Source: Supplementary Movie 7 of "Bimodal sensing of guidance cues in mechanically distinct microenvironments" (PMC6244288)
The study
The authors print thin lines of type-I collagen onto polyacrylamide gels of different stiffness, as parallel lines or crossed grids, and use drugs to test which parts of the cytoskeleton cells need to sense and follow the lines.

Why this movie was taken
It tests cells with two systems disturbed at once. MDA-MB-468 human breast carcinoma cells are on an orthogonal collagen grid in 50 µM blebbistatin (suppresses myosin II contractility) plus 50 µM nocodazole (disrupts microtubules). The cells are seen in greyscale transmitted light, with no fluorescent marker described for them; the red lines are the collagen grid. Lines are 1 µm wide, 15 µm apart. The gel stiffness is unclear: the description says "soft" but gives G' = 50 kPa, the paper's stiff value (soft is 2.3 kPa). Single panel, 58 frames, about 2 min apart; the printed clock (hours and minutes) runs from 00.00 to 01:54. No scale bar; use the grid spacing.

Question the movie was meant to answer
How do the cell's shape, its protrusions and its position relative to the collagen lines behave over time under both drugs?

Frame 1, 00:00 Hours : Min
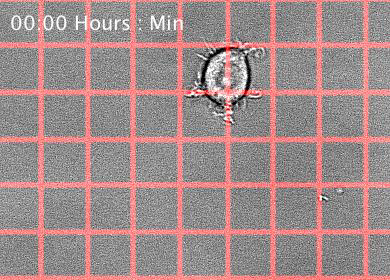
A single MDA-MB-468 carcinoma cell sits on a gel where collagen I is confined to a grid, so its integrins should find firm adhesion only along the lines. Normally, actin polymerization pushes protrusions outward, adhesions form where they meet collagen, and myosin II pulls on those adhesions, testing the substrate and drawing the body forward. Microtubules support polarity and trafficking, and also restrain contractility: in other cells, nocodazole releases GEF-H1, which activates RhoA and myosin II. Blebbistatin should block that myosin output, so the pair of drugs asks whether actin-driven protrusion, with little contractility and no microtubule array, can still find and follow the lines.

At the start the cell is compact and poorly spread, its body about 15 by 19 µm with the thick, high-contrast edge of a rounded cell. It straddles one line and covers a crossing, and from that crossing short protrusions, roughly 4–6 µm, run along three arms of collagen, with another cluster near the next crossing line. Protrusion is therefore still possible and is already biased toward collagen, although fine spikes also reach over the uncoated gel, probably filopodia or retraction fibres. No single direction dominates yet, and one frame cannot show whether these protrusions are growing.

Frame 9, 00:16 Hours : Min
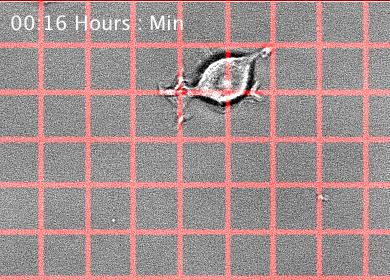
The cell is shifting from several short protrusions to two main adhesive arms, so actin-driven extension can still track collagen with both drugs present. One arm follows its line to the neighbouring crossing by about 6 min, turns onto the perpendicular line by 8 min, and by 16 min has branches along all three onward collagen arms, roughly 6–9 µm long. Actin assembly, probably Arp2/3- or formin-driven, seems able to explore several paths at once when integrins stabilize it on collagen.

The arm on the opposite side also reaches its own crossing by about 6 min and probes there until 14 min without branching far, but its tip has slipped off the line by 16 min and ends in a small knob, suggesting weakening adhesion. The lower protrusion has withdrawn, while by 14–16 min a small new one grips the first arm's line on the other side of the body. The body tapers between the two arms yet barely moves, so it is under some tension, perhaps from residual myosin activity or from membrane and cortical elasticity. Protrusion is therefore outpacing body translocation so far.

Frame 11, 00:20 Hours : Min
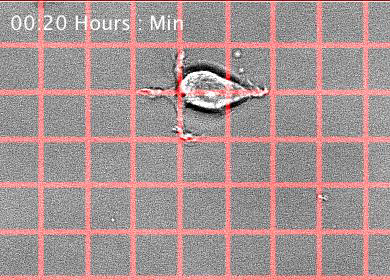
The cell resolves its two-armed tug-of-war: the weakly held rear arm lets go and the body moves toward the branched front. The slipped arm is still present at 18 min but gone by 20 min, when the body has advanced about 5–6 µm to the front crossing and become a teardrop aligned with the collagen line. Its new tail lies where a small protrusion had already gripped that line. Such a quick shift fits release of stored membrane and cortical tension after de-adhesion, perhaps with residual myosin pull, though the 2-min sampling cannot show whether detachment or forward pull came first. Two small round specks near the lost arm's path could be shed membrane or drifting debris.

Actin-driven extension speeds up too: the forward branch gains roughly 5–6 µm in the last 2 min, nearly reaching the next crossing, while one side branch reaches its crossing and turns onto the perpendicular line. Body translocation, lagging earlier, is therefore possible under both drugs, and contact guidance persists.

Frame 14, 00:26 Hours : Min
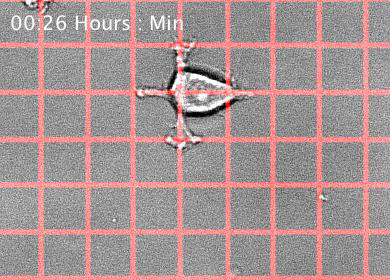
The cell now anchors its front across a crossing while its tail lets go, so it stays polarized but faces competing paths. Its leading edge advances only about 2–3 µm past the crossing line and broadens along it, probably because the two side arms now hold the front between them. The tail shortens by about 5 µm, mostly after 22 min, as the thin process withdraws along its line. Slow adhesion release plus membrane and cortical tension could do this without much myosin pull.

Actin-driven exploration shifts to the side arms. One settles on its crossing, probes just past it by 24 min, and by 26 min sends short branches both ways along the perpendicular collagen; the other reaches its crossing and splits similarly in the last 2 min. The forward arm stalls just short of its crossing. Local branching thus repeats at collagen junctions under both drugs, but no arm yet dominates.

The specks by the lost arm have moved off by 24 min and another appears elsewhere, so they are more likely drifting debris than shed membrane.

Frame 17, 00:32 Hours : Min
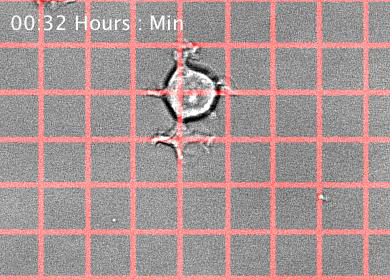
The cell loses its front-rear axis and starts re-polarizing at right angles, because its old tail and forward arm both fail while one side arm wins. The forward arm withdraws about 3 µm from its stalled position. The tapered rear shortens slowly until 30 min, then snaps in by several µm, rounding the body and leaving only a thin process near its old crossing. As in the earlier arm release, abrupt recoil after adhesion loss fits stored cortical and membrane tension, with residual myosin activity still possible.

Actin-driven growth now concentrates in one side arm. Its two opposed branches lengthen from a span of about 11 to 20 µm along the perpendicular collagen, and a third reaches about 6 µm beyond the crossing. One branch loops over bare gel at 30 min, yet by 32 min the main branches again lie on collagen, suggesting that off-line protrusions are poorly stabilized. The opposite side arm loses a branch, so this imbalance may set the next direction, although the body has not yet moved that way.

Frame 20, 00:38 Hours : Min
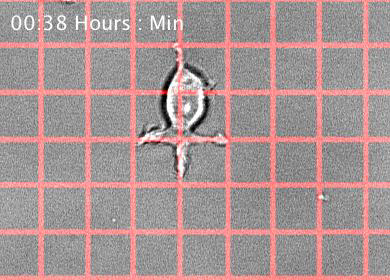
The cell completes its right-angle turn, supporting the idea that the imbalance between side arms would set its next axis. The old forward arm is gone by 34 min and the former tail shrinks to short wisps. Freed from these lateral anchors, the body narrows from about 16 to 12 µm and lengthens from about 17 to 21 µm along the perpendicular line. Its front end moves roughly 3–4 µm toward the branched crossing while its rear stays put, so this is mostly stretching, with only a small shift of the cell contents. Cortical and membrane tension between the two remaining anchors could produce this with little myosin activity.

Actin-driven growth continues in all three front branches: the opposed pair now spans about 29 µm, and the forward branch reaches about 12 µm past the crossing. One branch briefly turns at its next crossing at 36 min, then loses that turn. The opposite arm loses its branches and thins to a single tether, probably the new tail. Re-polarization along collagen therefore proceeds under both drugs.

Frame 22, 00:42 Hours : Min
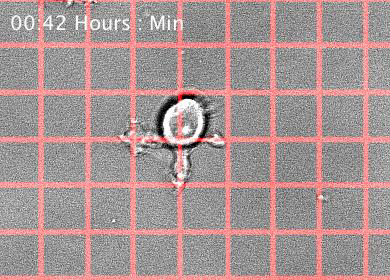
The cell completes the turn by moving its body: the tether I called the probable new tail lets go and the body follows its branched front. The tail withdraws about 5 µm by 40 min, leaving a small knob, and is gone by 42 min. The rear moves about 10 µm in all, roughly two thirds of it in the last 2 min. The bright spot in the nucleus, probably a nucleolus, moves about 2 µm forward by 40 min and 4–5 µm more by 42 min. This is therefore true translocation, not just the stretching seen earlier. The body rounds to about 14 by 16 µm and settles against the front crossing, a third release that fits elastic recoil, with residual myosin pull not excluded.

The front arms keep their hold and continue exploring. One side arm passes its crossing by about 4 µm and branches both ways along the perpendicular collagen, while the forward arm reaches its own crossing after brief off-line spikes disappear. The opposite side arm stalls and slips slightly off its line, perhaps losing adhesion.

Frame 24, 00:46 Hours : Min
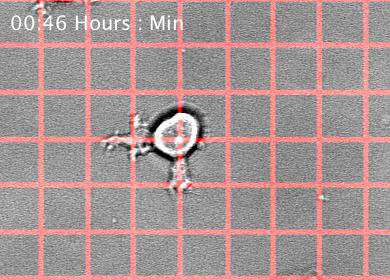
The cell loses the side arm that had slipped off its line and is now held mainly by two arms at right angles, so its body moves diagonally between them. The slipped arm barely changes by 44 min, then withdraws about 6–7 µm to a stub by 46 min, supporting the earlier suspicion of weak adhesion. The body advances about 1–2 µm, then roughly 3 µm more as that arm fails, ending over the crossing. The nucleolus shifts with it, so the contents move too. The faster step again coincides with release, though some advance preceded it; pull from the remaining adhesions, elastic or residual myosin-driven, probably contributes.

Actin-driven growth favours the surviving side arm, whose tip gains about 6 µm and lies about 10 µm past its crossing. Its processes fan across bare gel to gripping points on the perpendicular collagen, as taut bridges would. The forward arm sheds an off-line spike and spreads both ways along its crossing line, so junction branching persists under both drugs.

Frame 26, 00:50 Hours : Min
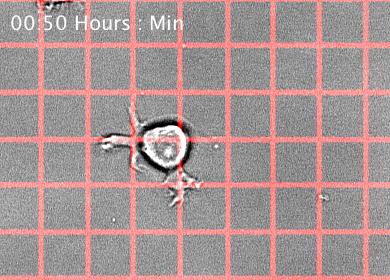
The cell pulls its body diagonally between its two perpendicular arms, and this time no large arm has to let go first. The body moves about 2–3 µm in each 2-min step, carrying the nucleolus with it, while only the small stub of the lost side arm disappears. Steady movement like this weakens recoil after release as the sole driver. Continuing pull from the front adhesions is likely, perhaps from membrane tension, actin flow or residual myosin activity. The body now lies mostly over bare gel, with corners drawn toward its arms, as if suspended from collagen anchors.

Actin-driven growth shifts within the arms. The side arm's tip stalls about 10 µm past its crossing, with a knob just off the line, but its opposed branches settle onto collagen and lengthen from a span of about 15 to 22 µm, mainly in the last 2 min. The forward arm extends about 5 µm farther past its crossing, though its forked tip still probes bare gel. Neither direction has won.

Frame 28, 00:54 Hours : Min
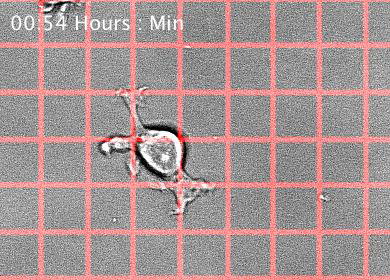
The cell slows its diagonal advance and spreads its grip, so the contest between its two perpendicular arms stays unresolved. The body and its nucleolus shift only about 2 µm in 4 min, less than half the earlier pace, and the body draws to a point toward the forward arm. With anchors in several directions, pulling forces probably now oppose one another.

Actin-driven growth concentrates on collagen. One opposed branch of the side arm reaches the next crossing by 52 min and splits both ways along it by 54 min, with a span of about 10 µm. The forward arm's crossbranches widen from about 13 to 21 µm; one swings off its line at 52 min but is back on collagen by 54 min, again suggesting that only collagen contacts persist. A web of membrane now bridges bare gel between two forward branches, probably suspended from their adhesions. The side arm's old tip does not advance; it bends off its line into a larger knob, as earlier arms did before withdrawing.

An out-of-focus rounded cell lies near the growing branch's tip at 52 min and is gone by 54 min, probably floating above the gel.

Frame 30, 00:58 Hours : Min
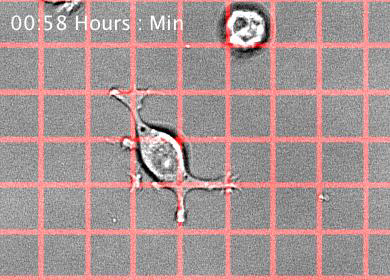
The cell loses the side arm's old tip but keeps its grip through that arm's opposed branches, so it becomes stretched diagonally instead of jumping forward. The tip withdraws only about 1–2 µm by 56 min, then about 6 µm more by 58 min, leaving a stub and a thin wisp. This supports the earlier inference that off-line knobs mark failing adhesion. The nucleolus advances about 1 µm by 56 min and only about 1 µm more as the tip recoils, so this release does not speed it up. The body becomes lemon-shaped, its ends drawn toward opposing anchors; these probably share the load and limit translocation.

Actin-driven growth favours the forward arm's crossbranch, which gains about 7–8 µm, passes the next crossing and sends short branches along the perpendicular collagen. The membrane web over bare gel has disappeared by 56 min, leaving the branches along collagen. The side arm's other opposed branch also reaches a crossing and splits.

A rounded neighbour appears within 2 min, probably drifting in from suspension.

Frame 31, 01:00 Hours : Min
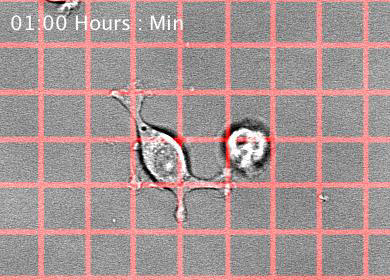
The cell holds its diagonal, multi-anchored stance while clearing the last of its failed arm. That arm's stub draws in by about 3 µm to a small bump on the body, yet the nucleolus advances only about 1 µm, no faster than in the preceding steps. Losing such a minor contact probably releases little tension, with the opposing anchors still balancing the load.

Actin-driven remodelling is confined to the arms. The forward arm's crossbranch pulls its outermost tip back slightly but strengthens its branches along the perpendicular collagen, and a curved membrane edge again spans from the body to one of them, probably suspended between adhesions. The forward tip rounds into a bulb on a thinner stalk, though still on its line, perhaps an early sign of weakening. Fine spikes now reach past the side arm's crossing.

The rounded neighbour shifts about 38 µm in 2 min, far too fast for crawling, which supports drift by a loosely attached cell. It now lies beside the crossbranch, but contact cannot be confirmed.

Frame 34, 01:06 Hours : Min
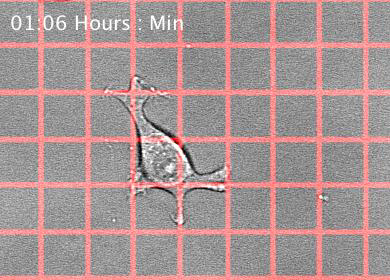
The cell reinvests in the upper opposed branch left from the former side arm, pushing cytoplasm and actin growth into it while the bulk stays anchored. Its narrow neck widens into a smooth taper. A dark vesicle-like body, probably the same one throughout, moves about 7 µm from the body's end up this branch by 64 min, then stops. If nocodazole has removed microtubules, cytoplasmic flow or actin-based movement is likelier than microtubule transport. The nucleolus shifts less than 1 µm, so this is stretching, not translocation.

At that branch's crossing, the arms along collagen widen from a span of about 14 to 21 µm, and a new pointed protrusion reaches about 5 µm beyond. The forward tip loses its bulb, sprouts fine spikes and holds its position, so my suggestion that it was weakening looks wrong. The crossbranch stops at its crossing line and broadens into a web there.

The rounded neighbour is gone from beside the crossbranch within 2 min without dislodging it, as expected for a drifting cell.

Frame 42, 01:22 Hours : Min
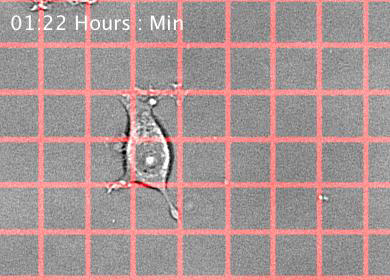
The cell turns again: it loses its crossbranch, and the body swings across to stand along the parallel collagen line between the upper branch and the lower crossing. One strand of the crossbranch has gone by 72 min, and the rest collapses by 74 min, leaving a speck at its crossing that may be adherent membrane. The body moves about 2 µm with that collapse, then about 4 µm more over 8 min. Recoil therefore starts the move, but sustained pull from the remaining anchors probably completes it, with residual myosin activity not excluded.

Actin-driven growth shifts to the new side: a lower protrusion reaches about 8 µm past its crossing, and one upper arm gains the next crossing and branches along perpendicular collagen. The opposite upper arm shrinks. The forward arm reaches its next crossing by 70 min but does not branch along it, then thins into a knobbed tether mostly off its line, probably becoming the tail.

The round nucleus is now easy to see around its nucleolus, probably because the stretched body has flattened.

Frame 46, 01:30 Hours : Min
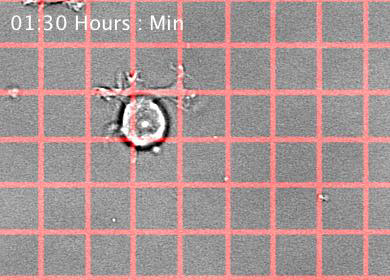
The cell lets go at its rear and moves its nucleus to the branched front, completing another advance along collagen under both drugs. The lower protrusion shrinks by 01:24 and is largely gone by 01:26, leaving a beaded thread that resembles a retraction fibre, while the knobbed tether, the tail I predicted, shortens to a bump. The rear advances about 12 µm and the nucleolus 11–12 µm, speeding up from about 1 to 4 µm per 2 min, so this is true translocation. The progressive shortening fits successive adhesion losses with elastic and cortical recoil against firm front anchors; residual myosin pull remains possible.

The body shortens from about 28 to 17 µm and rounds up, its thicker bright rim suggesting it is taller. A visible nucleolus and persistent arms favour de-adhesion over mitotic rounding.

Actin-driven growth widens the front along its collagen line from about 20 to 31 µm, with new processes beyond both crossings. One arm briefly bridges bare gel, but collagen remains its main support.

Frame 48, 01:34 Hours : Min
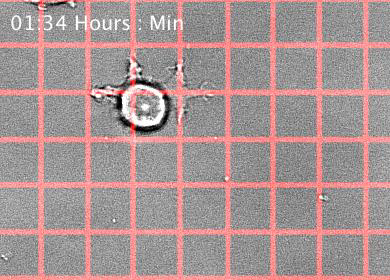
The cell finishes its rear release and moves onto the front crossing, where several actin-rich arms on collagen now hold it. Its nucleolus advances about 2 µm by 01:32 and 3 µm more by 01:34, and the body becomes nearly circular, about 14 µm across. Only a thin rear thread and a small side protrusion remain to disappear, so pull from the front anchors probably contributes alongside recoil. Membrane and cortical tension could supply it, with residual myosin activity still possible.

Actin-driven growth speeds up along the lines. The front widens from about 31 to 39 µm, mostly through the arm that now reaches about 11 µm past its crossing, and the forward arm nearly doubles to about 12 µm. At 01:32 fine spikes fan over bare gel and a web spans toward the far branches; both are gone by 01:34, while branches on collagen persist. Selective stabilization by integrin adhesion therefore appears to survive both drugs, even with a rounded body. As the web collapses, the far arm's link to the body becomes too thin or flat to make out.

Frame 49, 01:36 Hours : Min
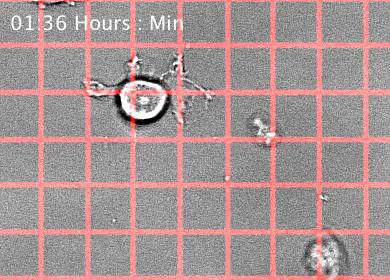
The cell keeps drawing its body onto the front crossing, and its far arm is now a set of nearly straight bridges, suggesting that these thin processes carry tension under both drugs. The nucleolus and body advance about 2 µm together, and the body flattens against the front, from about 14 by 14 to 15 by 12 µm. With almost no rear attachment left to recoil, sustained pull from the front anchors is the likelier driver, through membrane tension, actin flow or residual myosin.

The far arm's link to the body, not visible before, is now a fine thread over bare gel to the neighbouring collagen line. From there a strand cuts the corner to a tip still at the perpendicular line. The arm probably lost its hold at the crossing and was pulled straight between its remaining adhesions. So bare gel can be spanned, but the anchor points stay on or beside collagen.

The opposite arm gains about 2 µm, reaching its crossing as a loop, while the forward arm stalls, its tip swelling on a thinner base. The newly arrived clump and blurred rounded cell are probably drifting past.

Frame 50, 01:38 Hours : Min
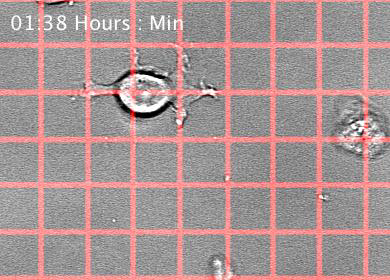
The cell centres its body on the front collagen line and stretches into a lemon shape between anchors on either side. The nucleolus and body rise about 2 µm together, keeping the recent pace with hardly any rear left to recoil, which again favours sustained pull from the front, whether membrane tension, actin flow or residual myosin.

The far arm is rerouted without losing its tip. The thin thread from the upper body and the corner-cutting strand are gone, and a strand now runs from the tip toward the lower branch, which has thickened and is clearly joined to the body. Upper links probably let go while the collagen-held tip kept its grip; whether this strand is new or the old one displaced is unclear. The tip sprouts short spikes, so actin assembly continues there.

The opposite arm's loop settles into a taper along its line, with fine processes about 5 µm past its crossing. The forward arm loses its swelling and thins.

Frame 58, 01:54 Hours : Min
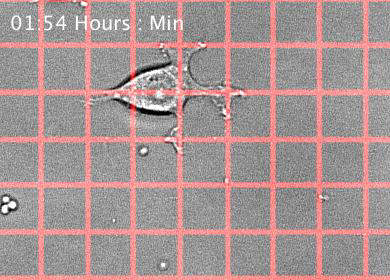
The cell turns once more along collagen, making its far arm the new front and leaving the opposite arm as a tail. The former forward arm is gone by 01:42, when arms along all three onward lines from the far crossing have reached or nearly reached their next crossings; by 01:46 they branch there. One tip extends about 5–6 µm farther by 01:54.

The body lengthens from about 17 to 22 µm and flattens against this front, its bright rim fading there as it probably thins and spreads. The nucleolus moves only about 4–5 µm, mostly after 01:40, so stretching outweighs translocation. The tail loses its branch by 01:50 and thins to slightly off-line threads but holds, so front pull can act without major rear release. A smooth concave edge persists between two arms from 01:42, as a tensed membrane and cortex would.

At the end, shape remains dynamic and protrusions largely collagen-guided under both drugs. Actin assembly and integrin adhesion may suffice, but residual myosin activity cannot be excluded.

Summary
The cell moves by extending actin-driven protrusions that persist where integrins can grip collagen, then letting weaker anchors go so the body follows the surviving ones. It began compact, with short protrusions at a crossing (00:00). It built two opposed arms by 00:16, lost one and shifted forward by 00:20, then turned at right angles (00:32–00:38) and moved its body along the new axis by 00:42. Competing arms then drew it diagonally and held it between several anchors (00:46–01:06). It turned again by 01:22, advanced its nucleus about 12 µm by 01:30 as its rear released, and ended elongated toward a three-armed front (01:54). The nucleus lay about 22 µm from its start, after a turning path of roughly 75 µm. The largest 2-min jumps, 4–5 µm at 00:20, 00:42 and 01:30, came with adhesion loss, suggesting elastic recoil. Yet losing an arm tip at 00:58 brought no jump, and advance at 00:50 and 01:36 without major release implies sustained front pull. Its source, whether membrane tension, actin flow or residual myosin, is unresolved.

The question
The movie answers this clearly for one cell's behaviour, but only partly for mechanism. Shape cycles between rounded (00:00, 01:30), spindle-like (00:38), multi-anchored (00:54) and elongated (01:54). Protrusions repeatedly follow lines, branch at crossings and turn onto perpendicular collagen; off-line spikes and webs are mostly transient, though taut processes can bridge bare gel between anchors. The body often sits partly over bare gel (00:54) while its arms hold collagen. Sensing and following lines therefore persist under both drugs. In the same paper's movies, blebbistatin-only cells on grids (Movies 5 and 6) also send branching arms along the lines, whereas untreated cells on a stiff grid (Movie 3) mostly spread over several squares and stay near their starting place for almost 4 h. The branched habit is thus not specific to microtubule loss and probably reflects lowered contractility. With few cells per condition, no check of drug efficacy and uncertain gel stiffness, this cannot show whether adding nocodazole makes guidance better, worse or unchanged.

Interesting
First, arms whose tips left the line and formed knobs often withdrew soon afterward (00:16–00:20, 00:54–00:58). Failing adhesion may precede retraction; I am moderately confident, since an on-line bulb at 01:00 recovered. Imaging paxillin and actin together would test whether adhesions disassemble first.

Second, the body advanced without major rear release (00:50, 01:36). Front adhesions probably pull it, but the force source is uncertain. Traction microscopy, laser-cutting single arms, phospho-myosin light chain staining and myosin II knockout with nocodazole could separate recoil, actin-based pull and residual contractility.

Third, the cell repeatedly chose a new front at crossings, despite nocodazole. Competition between local actin-adhesion sites may set polarity without a microtubule array. The turns are clear, the mechanism speculative. Tubulin staining would confirm depolymerization; Rac activity reporters, Arp2/3 or formin inhibition, and grids with different crossing spacing would test local competition.

